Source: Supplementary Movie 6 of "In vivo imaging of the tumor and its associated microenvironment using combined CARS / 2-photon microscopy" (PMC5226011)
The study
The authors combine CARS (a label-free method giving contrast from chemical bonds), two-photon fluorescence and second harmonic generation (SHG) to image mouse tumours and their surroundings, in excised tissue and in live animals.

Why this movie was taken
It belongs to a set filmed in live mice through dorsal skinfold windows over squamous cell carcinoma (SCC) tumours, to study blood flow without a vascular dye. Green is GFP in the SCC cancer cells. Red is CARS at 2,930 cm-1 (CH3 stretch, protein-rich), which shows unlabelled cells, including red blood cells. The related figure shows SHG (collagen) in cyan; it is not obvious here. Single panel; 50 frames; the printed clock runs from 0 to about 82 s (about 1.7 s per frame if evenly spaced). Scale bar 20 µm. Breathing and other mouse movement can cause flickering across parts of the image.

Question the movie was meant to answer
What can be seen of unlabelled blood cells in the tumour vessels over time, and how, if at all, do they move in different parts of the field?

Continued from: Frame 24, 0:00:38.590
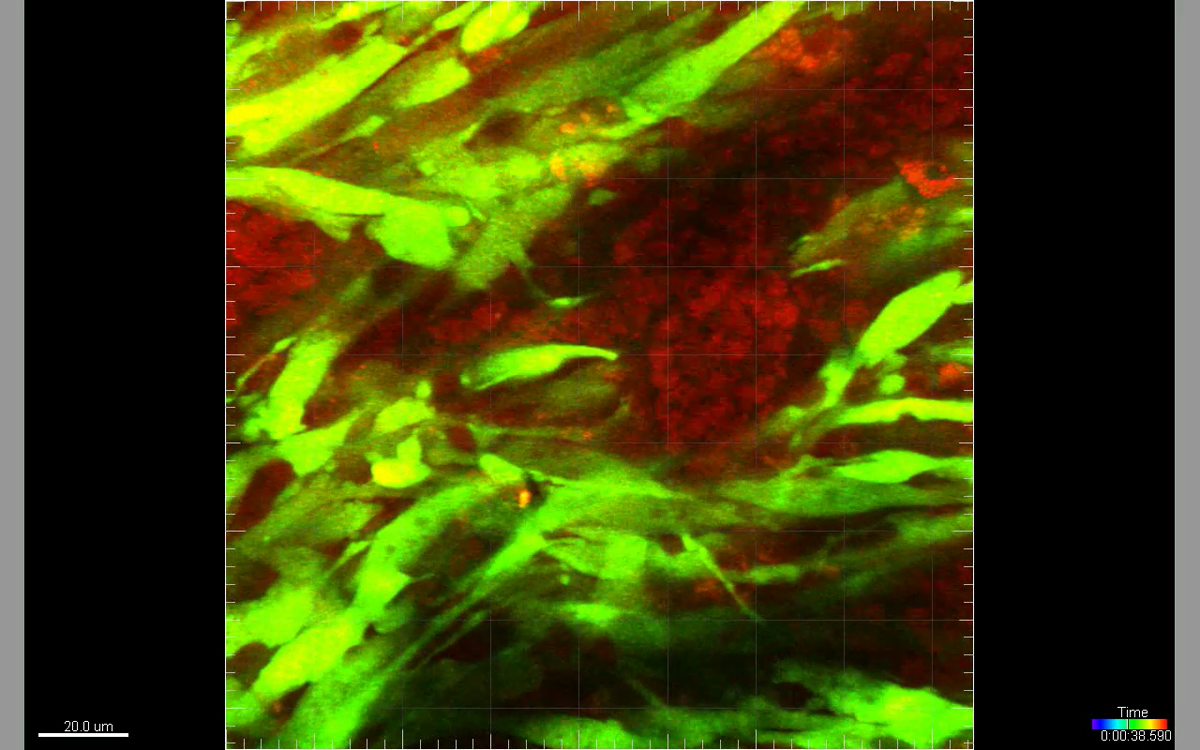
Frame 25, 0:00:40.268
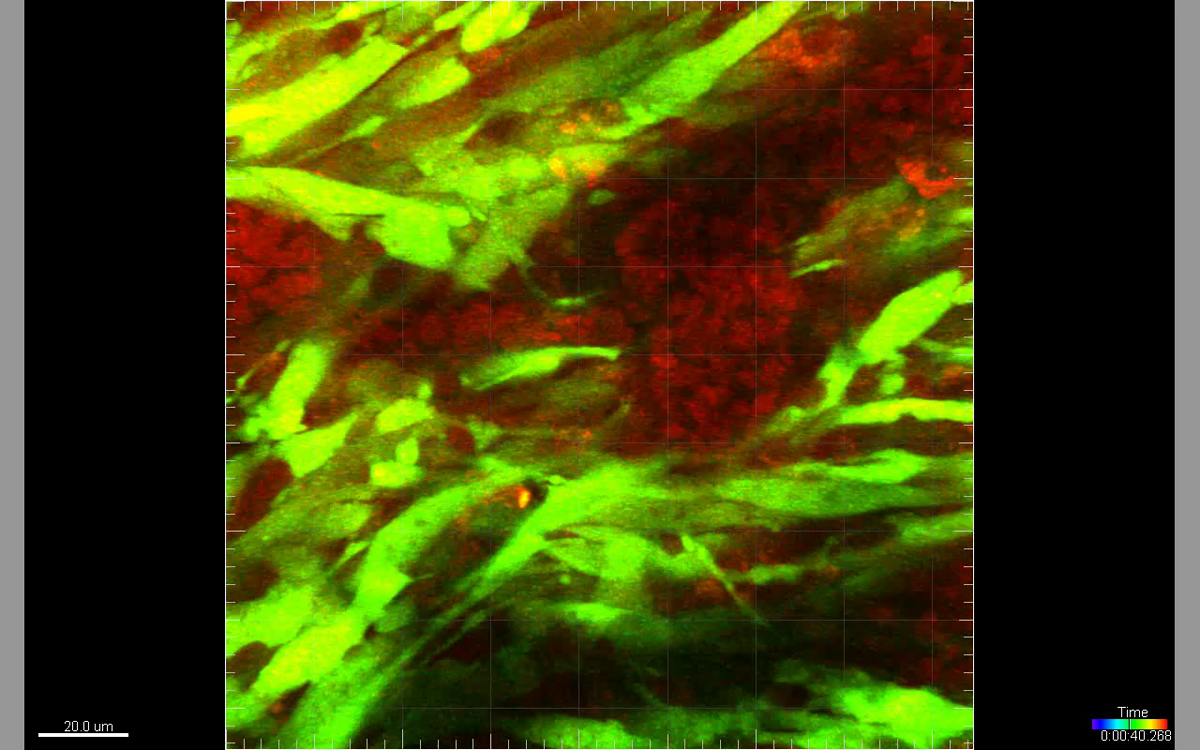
Red cells are still carried through the wide centre, at about 2.3-2.6 µm/s toward the upper-right branch. The column keeps its width while its compact mosaic opens into looser CARS-bright clumps with darker gaps, and rounded cells become clearer along its upper-left edge. Looser packing at an unchanged speed suggests that the incoming blood varies in how crowded it is, although a slight change of depth could contribute.

In the leftward arm, rounded red-cell outlines sharpen into a row above the long carcinoma cell, reaching almost to the column. This level was displaced a frame ago and has now returned to rest, so the sharpening does not show slower flow. Cells along the column's left side beside the arm move both away from the arm and toward the upper-right branch, as expected where one stream turns into another. A narrow dark gap remains, but a junction is probable.

Carcinoma cells below the arm change profile in the same image, one losing much of its GFP-bright body, which is too fast for migration and fits the same breath-like displacement.

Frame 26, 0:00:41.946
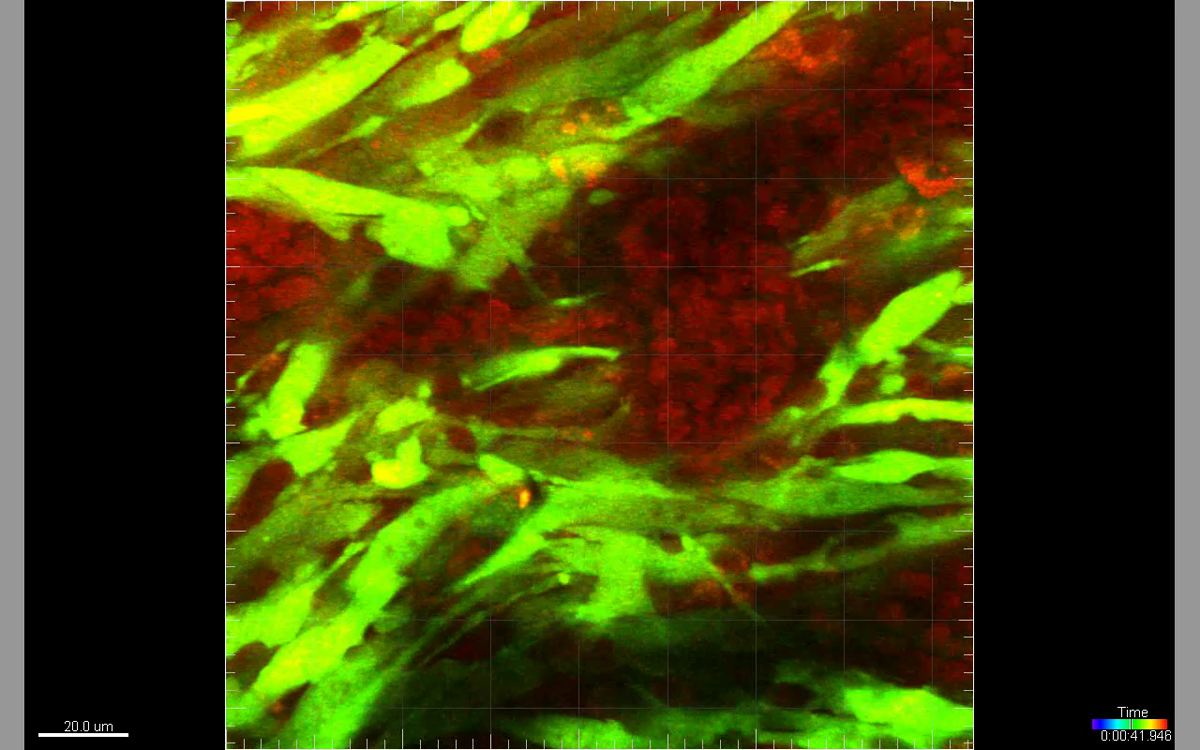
Red cells in the wide centre keep advancing toward the upper-right branch, at about 2.1-2.3 µm/s. The column's edges and the slender carcinoma cell beside it hold their places, while small rounded bodies with more distinct dark gaps come into view, most clearly in its lower half. The bright body on its left edge lies a few micrometres farther along than a similar one a frame ago, and the blood along this left side moves at about 2.4 µm/s, so it is not lagging noticeably behind the core.

In the leftward arm, the row of rounded red cells moves toward the column at about 2.3 µm/s and breaks into streakier texture, and the far-left blood advances at about 1.1 µm/s. The long carcinoma cell and the other tissue at this level are at rest in both images, so this change belongs to the blood. Deeper carcinoma cells change profile and a new GFP-bright one appears, but that displaced band lies well below the arm. The dark gap beside the column persists, so the junction is inferred from flow direction rather than seen as an open connection.

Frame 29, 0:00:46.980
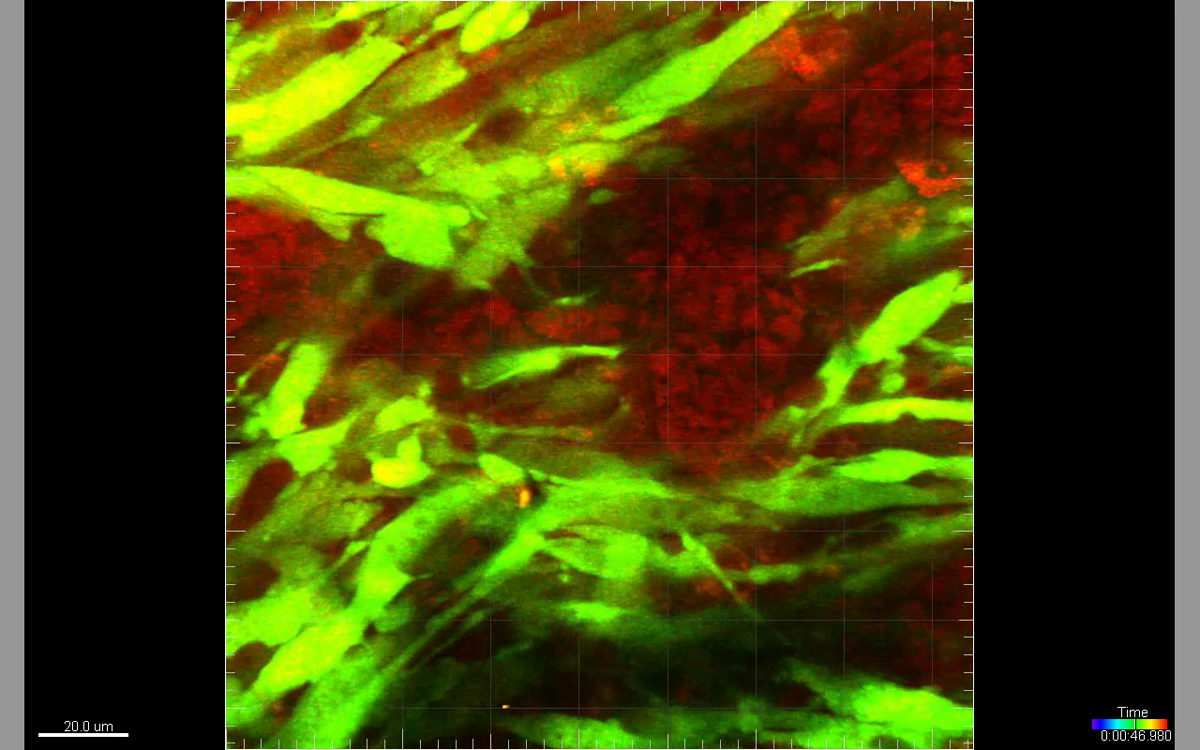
Red cells keep flowing through the wide centre at about 2.0-2.4 µm/s, and the texture of the passing blood changes within seconds. A fairly even, fine mosaic first fills the column, then coarser rounded clumps arrive with a dark cleft between upper and lower groups. One frame later the cleft has closed to a smaller gap slightly farther along, and the lower half is fine-grained again. The tissue around the column is at rest throughout, so this is packing that varies in the blood itself: loose clumps and plasma gaps that are carried along and break up.

The leftward arm moves at about 2.3-2.7 µm/s, the far-left blood at 1.1-1.5 µm/s and the upper-right branch at about 5-5.6 µm/s. Larger rounded outlines in the arm and branch come without slowing. The speeds differ several-fold between these parts while all feed in the same direction.

Granular cells at the upper-left border change only in the last image, when the displaced band lies there. Deeper, one carcinoma profile splits early and stays split, which is its return to the resting plane rather than migration.

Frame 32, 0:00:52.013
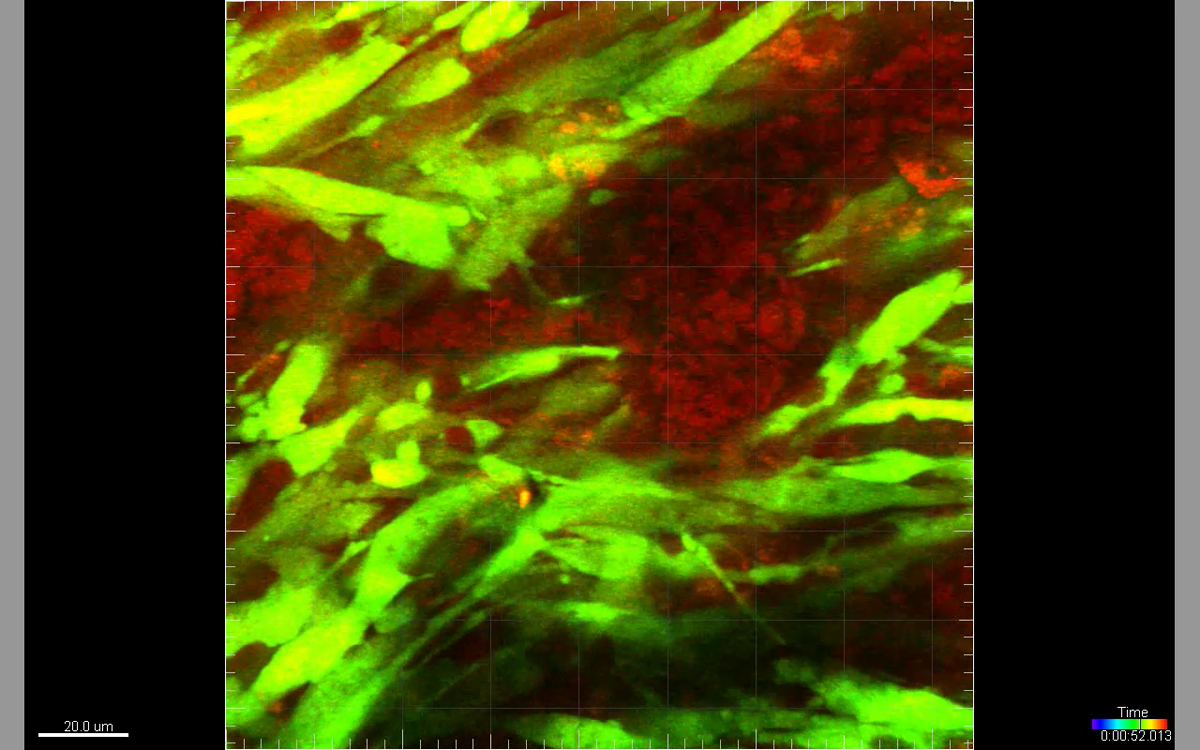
Red cells pass through the wide centre at about 2.3-2.7 µm/s, and the leftward arm carries moving blood toward it at about 3 µm/s. In the arm, the large rounded outlines start to break up within one frame, while the long carcinoma cell beside them is unchanged, and they end as fine, streaked texture. Tissue displacement is therefore a poor explanation for the onset. The upper-right branch moves at about 6 µm/s and also turns finer.

In the centre, the mosaic coarsens into clumps, then ends as smaller, more even outlines as new blood arrives from its lower end. CARS-bright texture briefly extends into the dark gap between arm and column. With cells in the arm heading for the column and cells beside the gap turning along it, a junction is the better reading, though a change of depth could also bridge the gap.

The long carcinoma cell broadens and then narrows again, and in the last image new GFP-positive profiles appear below the arm and at the column's lower right border. That is too fast for migration and fits one displaced band moving on through successive images.

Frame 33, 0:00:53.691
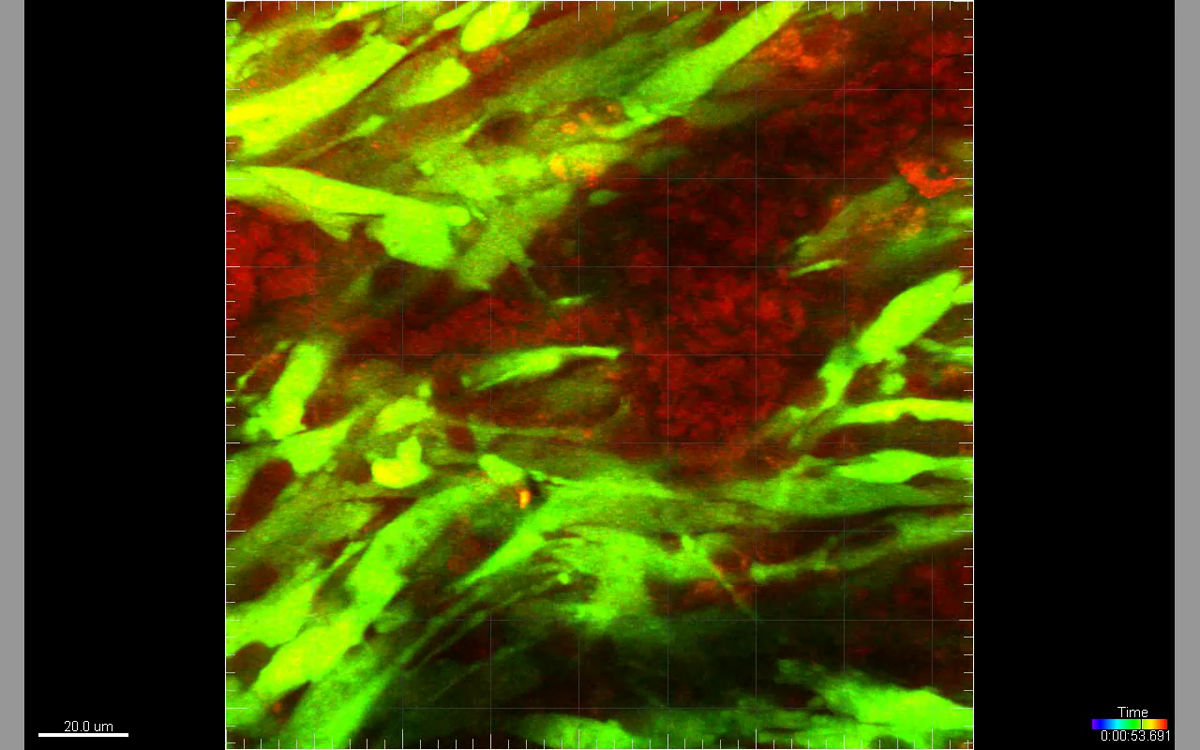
Red cells have moved another 4 µm through the wide centre toward the upper-right branch, at about 2.4 µm/s. The even mosaic opens into more irregular CARS-bright clumps with darker gaps, and a rounded body appears near the column's upper-left edge. The speed is unchanged, so the coarser texture does not mean slower flow.

In the leftward arm, streaks give way to broader clumps, but the blood still advances at nearly 3 µm/s. The far-left blood, with larger rounded outlines, moves at about 1.5 µm/s and the upper-right branch at about 6 µm/s. The carcinoma cells beside the arm and far-left blood hold nearly still. The dark gap beside the column largely persists.

Just below the long cell, GFP-positive profiles fade or change shape and the GFP-bright cell at the column's lower right border dims, as this level returns to rest. Deeper, two profiles merge as the displaced band reaches them. Carcinoma cells cannot migrate that fast, so breathing probably moved this tissue. The lower part of the column was displaced a frame ago, which could account for some of its change in texture.

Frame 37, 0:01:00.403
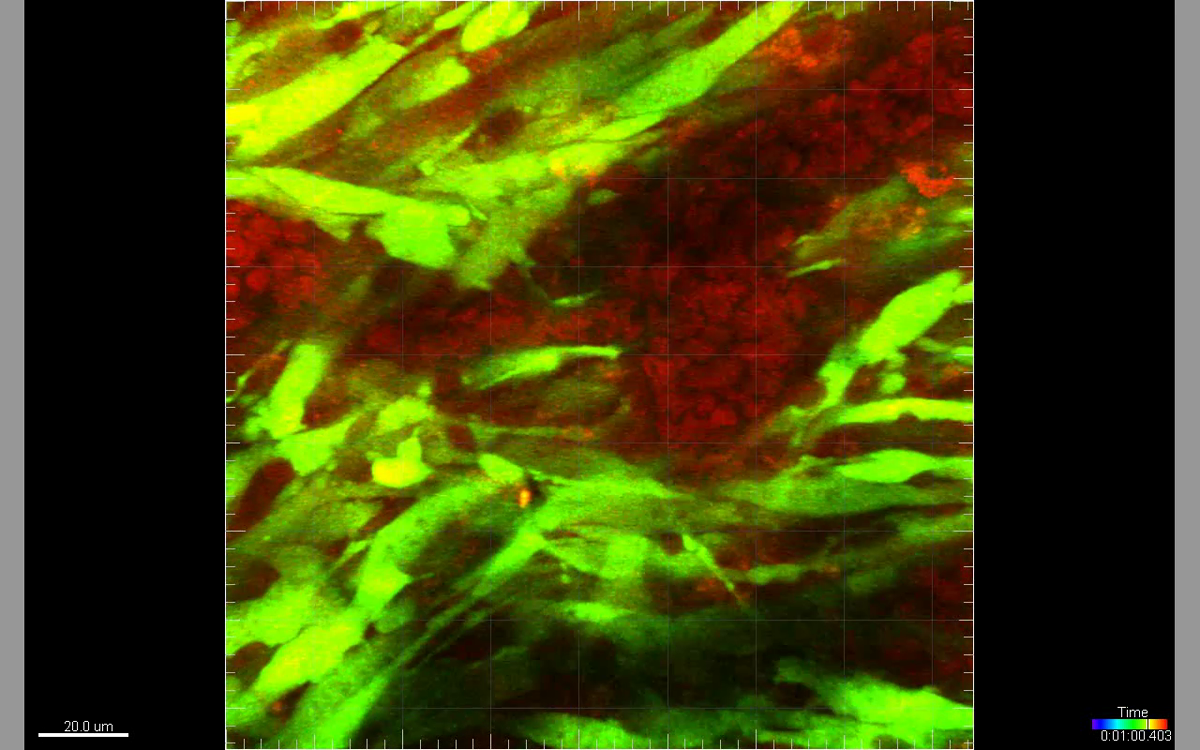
Red cells flow on through the wide centre at about 2.3-2.5 µm/s, reaching nearly 3 µm/s in its upper part. The column's loose clumps tighten into a compact, finer mosaic over about 3-5 s, then open into larger rounded bodies with darker gaps, while the carcinoma cells along its right border barely move. The steady speed suggests that packing varies in the blood that arrives.

Beside the thin carcinoma process at the column's upper right edge, a rounded CARS-bright body lies about 4 µm closer to the upper-right branch in each successive image. It is probably one red cell moving with the surrounding stream at about 2-3 µm/s. In the branch itself the cells accelerate to about 5.7 µm/s. Rounded outlines sharpen there and in the far-left blood, but neither region slows clearly.

Deeper carcinoma profiles separate early and stay separate. In the last image, the upper-left border cells merge and their granular neighbours fade, as they did near 37 s. That recurrence supports reversible displacement, probably breathing, over migration.

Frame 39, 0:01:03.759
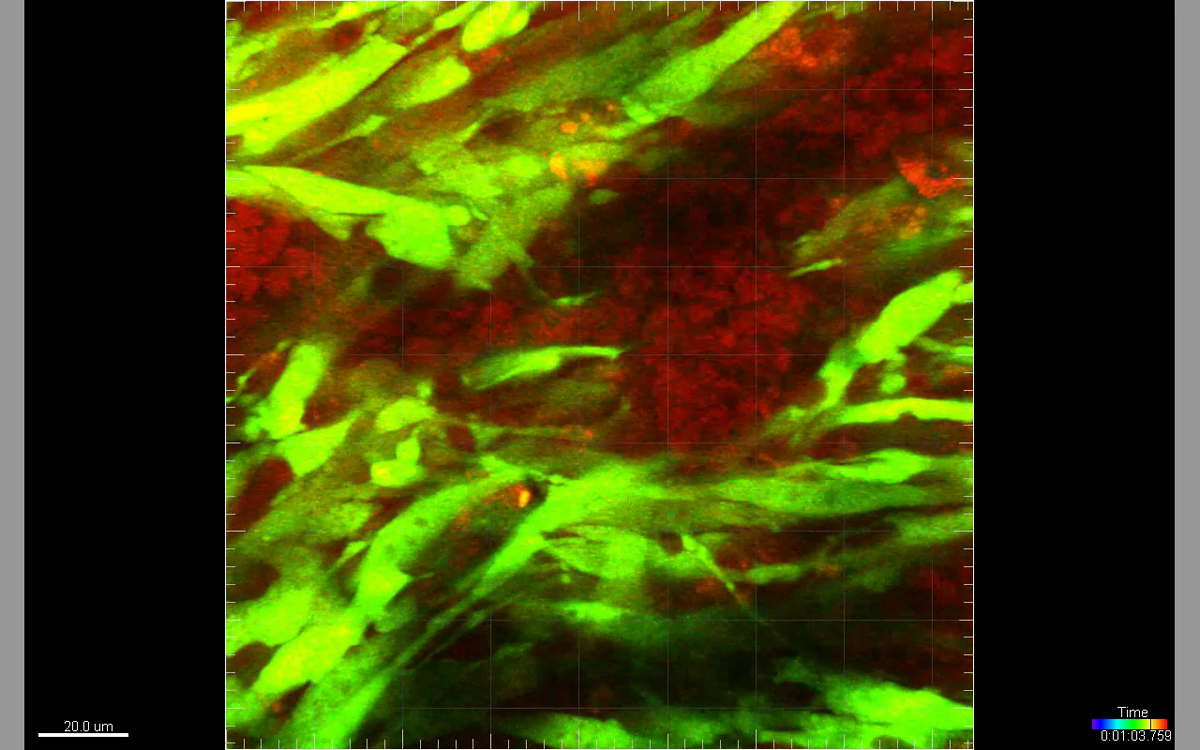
Red cells keep moving through the wide centre toward the upper-right branch, at about 2.3-2.4 µm/s, and the lumen holds its outline. The larger rounded bodies give way to clumps, and the lower half then fills with finer, more closely packed blood, while the slender carcinoma cell on its left barely moves. The rounded body near the upper-right wall is no longer distinct, as expected of a cell carried on by the stream.

CARS-bright texture now extends across much of the upper part of the gap between the leftward arm and the column, and rounded red cells move along the arm at about 2 µm/s toward it. This modestly adds to the case for a junction, although the lower gap persists.

At the upper-left border, merged carcinoma cells separate and their granular neighbours return within one frame, then stay, so that displacement was reversible. Next, carcinoma profiles below the arm shrink or vanish, too fast for migration. The affected tissue forms a band across the image that lies lower each time, as expected if one brief breath catches a different part of each scan; the tissue may well move as a whole.

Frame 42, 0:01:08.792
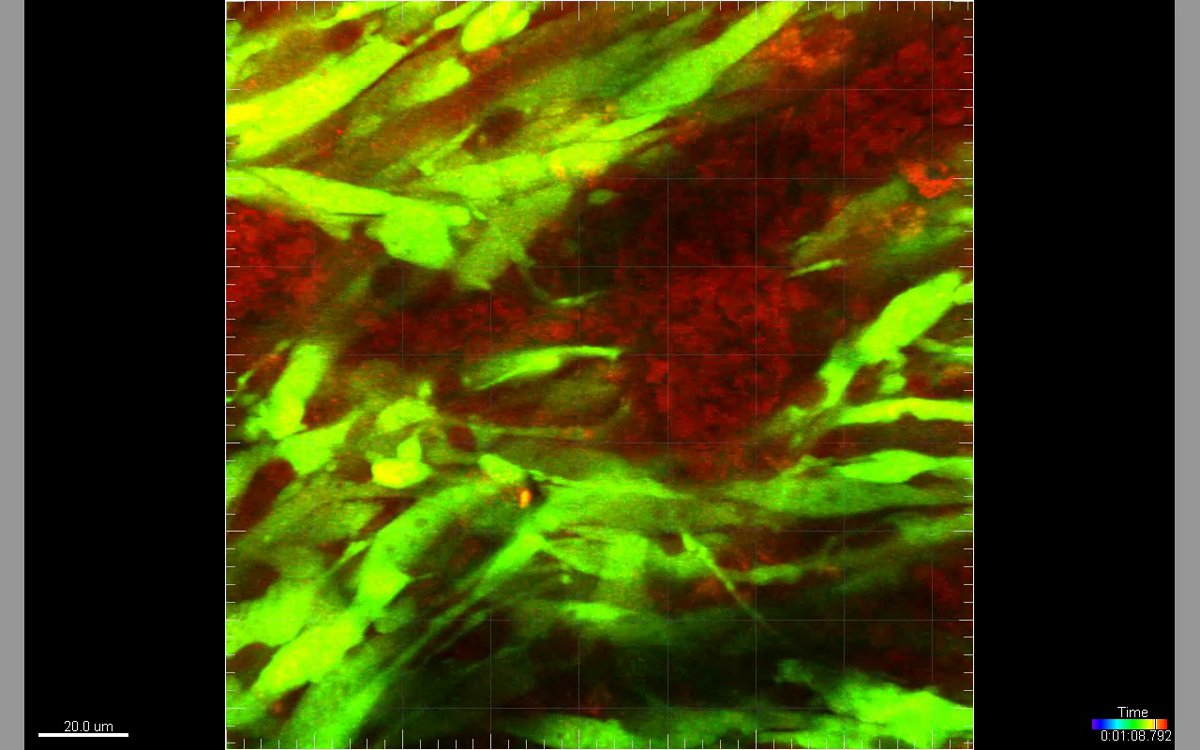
Blood flow quickens in parts of the network. Cells leaving through the upper-right branch speed up from about 5.8 to nearly 7 µm/s, and the far-left blood from about 1.3 to 1.8 µm/s, while the wide centre stays near 2.5 µm/s and the leftward arm near 3 µm/s. Within the centre's fixed outline the mosaic becomes patchier, then gathers into a compact, rounded mass, and ends as coarser clumps with dark gaps. The slender carcinoma cell on its left stays put, so this is passing blood of varying packing. At the end, CARS-bright texture reaches from the leftward arm almost to the column, which modestly supports a junction.

A GFP-bright carcinoma profile appears below the arm within one frame and persists, as that level returns to rest. In the last image the upper-left border cells merge and their granular neighbours fade, as they did near 37 and 60 s. The clumpier upper-right blood lies at the same level, so its texture there is unreliable, but the quickening began before that displacement.

